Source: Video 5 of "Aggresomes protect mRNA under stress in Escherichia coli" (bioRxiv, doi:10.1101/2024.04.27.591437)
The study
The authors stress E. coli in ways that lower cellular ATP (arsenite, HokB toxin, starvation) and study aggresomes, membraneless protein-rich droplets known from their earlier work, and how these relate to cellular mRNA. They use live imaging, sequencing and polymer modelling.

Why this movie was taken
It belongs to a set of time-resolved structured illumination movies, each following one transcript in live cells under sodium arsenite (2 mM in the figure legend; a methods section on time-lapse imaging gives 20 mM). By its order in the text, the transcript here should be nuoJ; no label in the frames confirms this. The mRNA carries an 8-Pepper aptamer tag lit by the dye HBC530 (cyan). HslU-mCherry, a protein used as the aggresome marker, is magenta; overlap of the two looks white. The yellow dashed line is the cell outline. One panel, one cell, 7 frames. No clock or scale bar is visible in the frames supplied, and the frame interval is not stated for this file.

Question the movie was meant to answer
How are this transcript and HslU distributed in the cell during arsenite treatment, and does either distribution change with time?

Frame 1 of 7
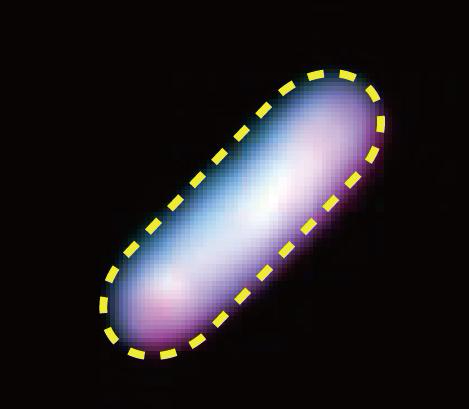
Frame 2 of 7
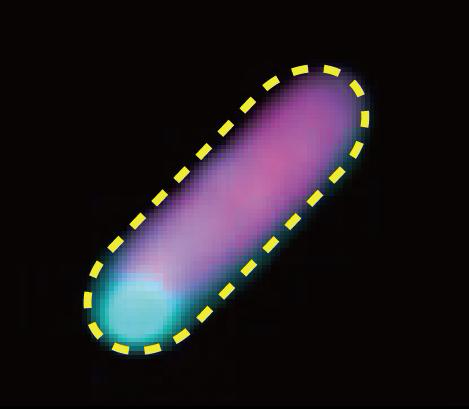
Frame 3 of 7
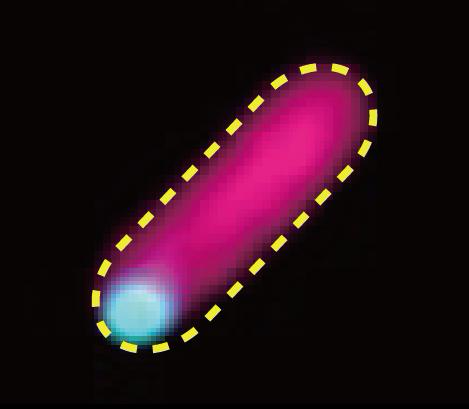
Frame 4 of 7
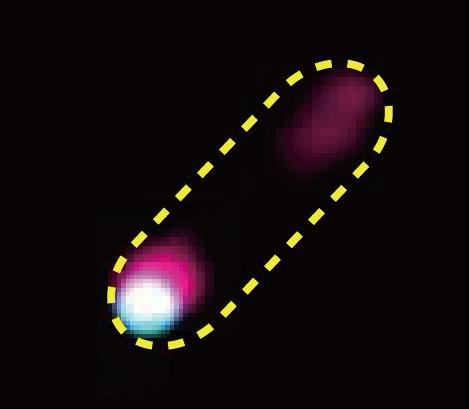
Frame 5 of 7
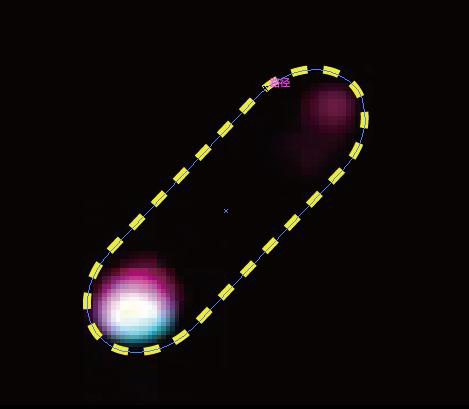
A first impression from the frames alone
The transcript clusters at one pole while HslU is still dispersed; HslU condenses at that site later. Seen: in frame 2 the transcript has a bright polar body plus a haze, and by frame 3 the haze is gone. HslU still fills the cell body without a focus in both frames. In frame 4 HslU has left mid-cell, and most of its visible signal lies over or beside the transcript body. An aggresome that forms first and then takes in mRNA would predict the reverse order. Inference: clustered mRNA may mark or seed the place where HslU condenses, or it may respond earlier to the same ATP fall. Per-frame scaling could shift the apparent onset of either signal, but it cannot easily create a polar transcript body beside a cell-filling HslU signal. HslU is one marker, so other aggresome proteins could already be clustered unseen.

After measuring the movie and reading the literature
Messenger RNA sometimes clusters before the aggresome marker
In three of four published arsenite-stressed E. coli cells, a tagged messenger RNA is seen gathered at a cell end before the usual aggresome marker protein is, but the fourth cell does not follow this order and nothing here shows that the RNA causes the protein to gather.

No mRNA depletion, second protein marker or HslU onset count was available, so whether the mRNA causes HslU to condense is untested. What can be checked is order, in four selected cells.

When E. coli loses ATP, proteins such as HslU gather into polar droplets called aggresomes, and some mRNAs end up there too. The first reader saw the mRNA arrive first in this cell, and that is correct. The transcript is peaked at one pole in frame 2 and almost wholly polar in frame 3, while HslU fills the cell and declines toward that pole; in frame 4 HslU has left mid-cell and lies over or beside the transcript. The merged colours alone would be risky: channels saturate and the merge is not a simple sum. Fig. 2a settles it with separate channels and times: nuoJ focal at 10 and 20 min, HslU at 30. A faint polar HslU bump at time zero counts slightly against it.

The order holds in 3 of 4 arsenite cells. In the nlpE cell the transcript is polar by 10-20 min and HslU at about 30, but both clear from mid-cell together at 40. In the mukF cell it holds at the upper pole; at the lower pole HslU is already enriched by 40-50 min, about when the weaker transcript focus appears. The glpK cell goes the other way: HslU is at least as polar as the transcript from 10 min. Single-colour controls show no transcript foci but cannot test order.

Simple seeding is disfavoured. HslU also condenses at a transcript-free pole in the nuoJ cell, and in the mukF cell is strongest opposite the main transcript focus. In its favour, the only HslU focus that survives in the nuoJ cell is at the transcript pole. The best reading is partly independent schedules that differ by transcript and cell, with HslU a late client in some; other proteins may already be clustered unseen (inference). Plasmid-expressed tagged transcripts may also behave unusually, although three others stay diffuse.

The paper prints the order in Fig. 2 but I found no statement of it in the passages read; it plots only transcript foci and models protein demixing first. A later review calls HslU an early entrant that helps nucleate the condensate and leaves RNA's nucleating role open. RNA seeding of engineered granules is known in human cells. What remains is a visible, unremarked, not universal ordering of modest interest. An HslU onset curve from the raw data beside Fig. 2e-h, with mRNA depletion and a second marker, would decide it.

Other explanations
1. Clustered mRNA seeds or positions HslU (about 10%). For: order in 3 of 4 cells; final coincidence; hexanediol and doxorubicin impair aggresomes, but both are non-specific. Against: glpK order; transcript-free HslU focus; mukF mismatch.
2. Other aggresome proteins condense first, recruit mRNA, and HslU is a late marker (a sub-case of the best explanation, about 25 of its 60 points). For: the paper's model has protein demixing first. Against or missing: no second marker over time.
3. Display scaling, inconsistent merging or detection threshold makes the transcript appear early (about 20%). For: clipping, non-additive merge, hand-assembled panels, frame-1 HslU bump. Against: in the nuoJ cell a cell-filling HslU panel beside a solely polar transcript cannot come from linear scaling of one common distribution.
4. Tag or overexpression behaviour (about 10%). For: arabinose-plasmid transcripts with 8-Pepper. Against: tagged dps, gmhA and gppA stay diffuse to 90 min; untagged FISH shows foci at 30 min, though that does not test order.

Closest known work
Nearest opened: PMC13386906 (review, passages opened). Same system; calls HslU a fast, early entrant that helps nucleate condensates, has mRNA partitioning in, and lists RNA's nucleating role as open. What is left as new: three single-cell examples, unremarked in the text read, where a tagged transcript is visibly focal before HslU. PMC6642089 (passages opened): RNA recruitment seeds engineered granules in human cells; same idea, different system, with perturbation. Abstracts only: PMC13193609 and PMC11839049 (HP-bodies in starved E. coli); PMC13753797 (RNA-dependent RNase E bodies in Brucella); PMC8782181 (pre-existing complexes proposed as seeds). The group's earlier aggresome papers (Pu 2019, cited; a 2021 paper recalled from memory) were not reached, so earlier HslU timing was not checked.

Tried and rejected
Channel misregistration: red and green whole-cell centroids differ by about 2-6 px across movies, against a 48-65 px polar body; rejected for the order, though it may add to the side-by-side look in frame 7. HslU exclusion from the pure-cyan body: rejected, because split panels show HslU there and the merge is not a simple sum. General dye or arsenite artefact: made unlikely by Video 9 and Extended Data Fig. 2e. Clustering without stress: not seen in Video 1. A universal transcript-first order: rejected on glpK, where mid-cell/pole display values at frame 2 are about 110/219 for R and 130/235 for G, and at frame 3 46/217 and 118/232; R includes cyan bleed, so HslU is if anything more polar than shown. Not testable here: absolute intensities, bleaching, and cell-to-cell HslU onset.

